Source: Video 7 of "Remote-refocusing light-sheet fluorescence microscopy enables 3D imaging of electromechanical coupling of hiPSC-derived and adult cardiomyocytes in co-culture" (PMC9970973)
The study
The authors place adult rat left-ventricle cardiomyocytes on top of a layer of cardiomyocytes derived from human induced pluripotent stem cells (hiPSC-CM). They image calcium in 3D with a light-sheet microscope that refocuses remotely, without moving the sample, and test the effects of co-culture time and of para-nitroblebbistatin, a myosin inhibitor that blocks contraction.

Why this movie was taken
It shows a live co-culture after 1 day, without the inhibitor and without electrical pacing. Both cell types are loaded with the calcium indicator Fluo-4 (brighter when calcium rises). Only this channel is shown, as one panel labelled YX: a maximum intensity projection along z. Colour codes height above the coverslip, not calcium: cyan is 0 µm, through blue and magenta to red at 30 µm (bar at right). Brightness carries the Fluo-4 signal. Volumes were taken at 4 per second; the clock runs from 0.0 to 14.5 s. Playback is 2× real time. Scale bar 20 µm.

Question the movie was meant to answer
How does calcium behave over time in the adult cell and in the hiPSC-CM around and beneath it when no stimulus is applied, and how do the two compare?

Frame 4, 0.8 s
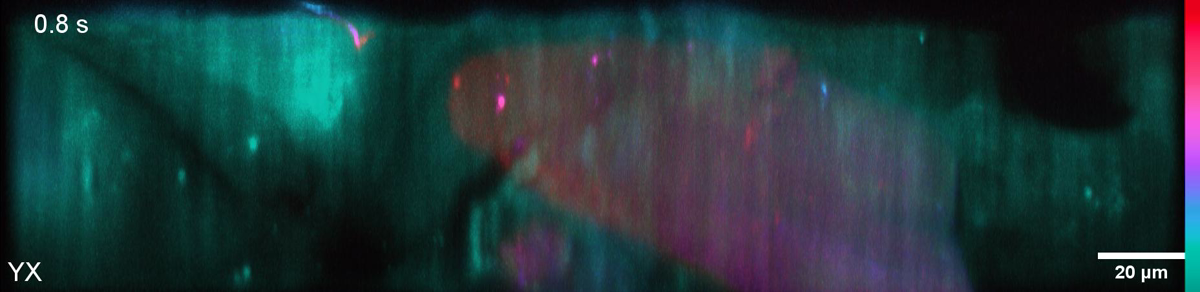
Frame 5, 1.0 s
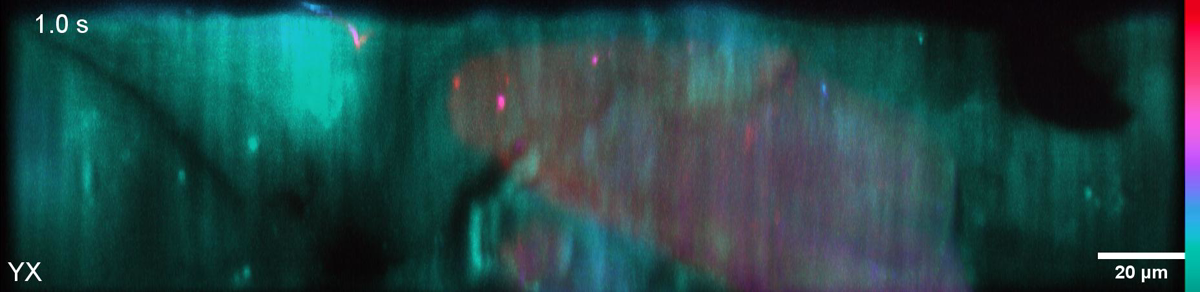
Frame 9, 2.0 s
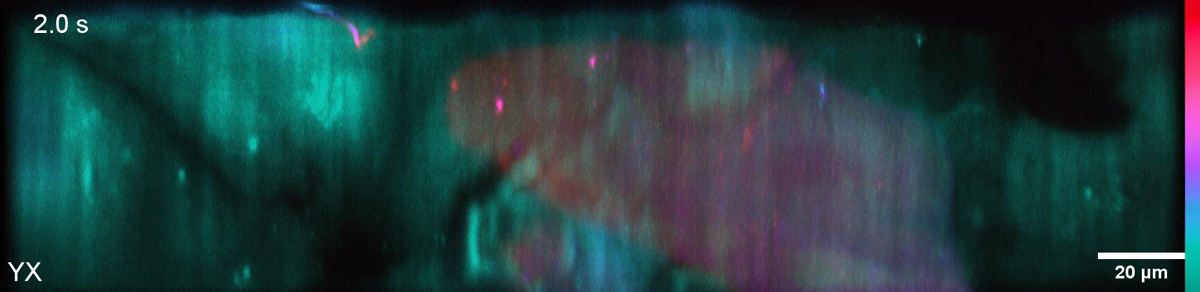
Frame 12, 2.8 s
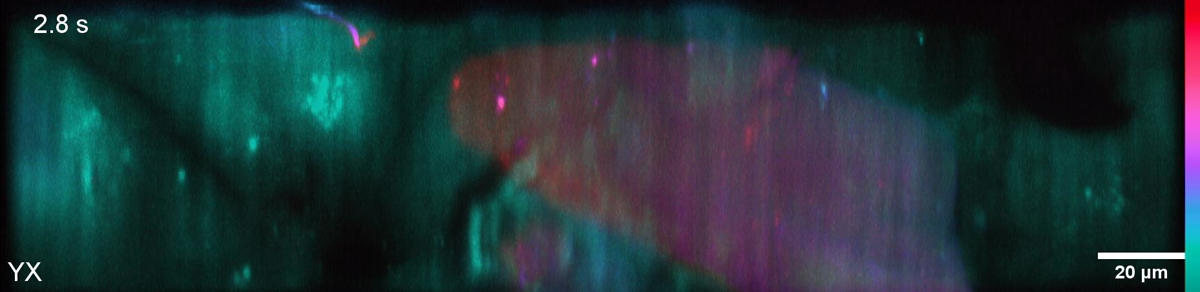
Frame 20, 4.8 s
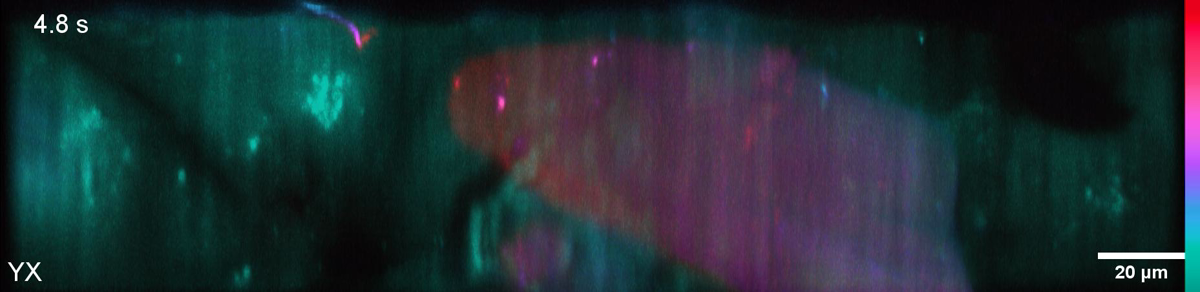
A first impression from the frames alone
Adult cell shows no clear transient through three layer beats, despite the study's synchronized label. Seen: three strong layer transients, each with only about a 5% change in the adult cell's higher-lying signal, matched by a nearby high-lying fragment, and with no wave or shortening. The background leads one to ask about synchrony. In a colour-coded projection, layer light showing through the adult body can look like a synchronous adult transient. Inference: coupling is absent or subthreshold, or this adult cell cannot be excited.

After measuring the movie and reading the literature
Heart cell labelled synchronized barely responds to neighbours
In one recording published as synchronized, the rat heart cell lying on beating stem-cell-derived heart cells shows no full calcium beat of its own in 3 of 3 beats; it brightens only 3-13% with the layer below and is nudged by it, which partly shapes the published trace.

The cause of what follows is untested: there are no raw planes, no paced run of this cell and no gap-junction test.

An adult rat cardiomyocyte lies tilted over a sheet of hiPSC-derived cardiomyocytes, touching it at one end. The sheet fires three spontaneous calcium transients. The first reader said the adult does not, although the pair is labelled synchronized. For this one cell, in 3 of 3 beats, the pixels agree.

In the depth-coded movie the layer roughly doubles at each beat, while red, high-lying adult signal changes by 3-6% over much of the cell and 10-12% at its low end. The grey-green flush over the adult is layer showing through: it is equally large beside the cell. Video 6 cuts the same recording through z. There the adult rises 3-13%, mostly with the layer's own waveform. A fast adult-type component never exceeded 5% in 21 ROI-beat tests (largest 3.7%), whereas a coupled adult in Video 8, seen in the same view, rose 55-82% in 9 of 9. Injected 5-20% transients were recovered. Of four other adults measured, three fire and one, already called uncoupled by the authors, does not.

Two things were missed. Both ends and most specks shift the same way by about 0.2-1 um around each beat, so the cell appears to be carried by the layer; one speck first moved the other way. And its baseline climbs about 20%, which the authors note.

The paper plots this cell. Figure 6c gives 0.11-0.21 on an enlarged axis, peaking 0.5-1 s after the layer. Its ROI straddles the moving tip. Displacement of a still image alone gives 3-4% there. Correction moves the first peak from 2.0 to 1.25 s, but beats 2 and 3 still peak late, so motion explains the lag in one beat of three.

The residual is not settled. It exceeds glare in the gap beside the tip (about 1 count against 3-6), and in two columns it is larger on the upper side, both against simple leak. The waveform, zero lag over most of the cell and the larger rise near contact favour leak. A small real rise stays possible.

Biologically this is ordinary: 12 of 24 day-1 adults were not coupled by the authors' count, and partial early coupling is known. Figures 4, 5 and 6d show firm adult transients, so the paper's main finding stands. What is left as new is narrow: this one exemplar does not show a clear adult transient, and leak or motion could resemble coupling where scoring is visual. I did not count how often that happens.

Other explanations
1. Small real calcium rise (electrotonic, strain-driven or local), about 30%. For: interior exceeds gap glare; top-side excess; +3.7% (SE about 1.1%) at best in one ROI-beat; late peaks in beats 2-3 survive motion correction at the tip. Against: layer's waveform, zero lag, largest at contact.
2. Full synchronized transient as captioned, about 5%. For: Fig 6c rises at each beat. Against: 0 of 21 tests above 5%; coupled control 55-82%.
3. Calcium-overloaded or damaged adult that cannot fire, not excluded (overlaps with the main reading). For: rising baseline, poor calcium control suggested by the authors. Against: striated, elongated, dye still rises about 20%, so not saturated.
4. Uncoupled versus unexcitable: cannot be separated.
5. Stage drift, splicing, bleaching: static layer specks within about 0.5 px in x, regular frame differences, baseline rises rather than bleaches: rejected.

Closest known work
Nearest: PMC9970973 (source, opened): plots this cell as synchronized and reports a minor-rise adult in Supp Fig 8 as uncoupled; left as new is only the leak and motion check of the Fig 6c exemplar. PMC12787915 (opened, passages): single cardiomyocytes on fibres over a monolayer, 46% synchronized in the first hours through weak contacts; same partial early coupling, other cells and method. PMC10952556 (opened, passages): minimal motion can cause severe artefacts because dF/F is small; same artefact, optical mapping of contracting hearts. PMC5754453 and PMC9971815 (abstracts only): motion versus Fluo-4 in iPSC-CM video; light-sheet calcium imaging of isolated ventricular myocytes.

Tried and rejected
Texture test separating real calcium from leak failed its own positive controls and is not used. Phase correlation was dominated by fixed stripes at the right end, so specks and edges were tracked. Net shortening cannot be firmly measured: ends give about 1.5 px in roughly 500, but the end tracking is noisy (sd 0.4 px) and specks do not agree exactly. Top-edge tracking suggests 2-4 px lift mid-cell, possibly biased by brightening. The motion search had a 0.5 px grid. Red in Video 5 is saturated, so green was used. Black-level clipping limits the glare estimate. One patch of the uncoupled Video 11 adult rose 18% in green beside a bright layer region.

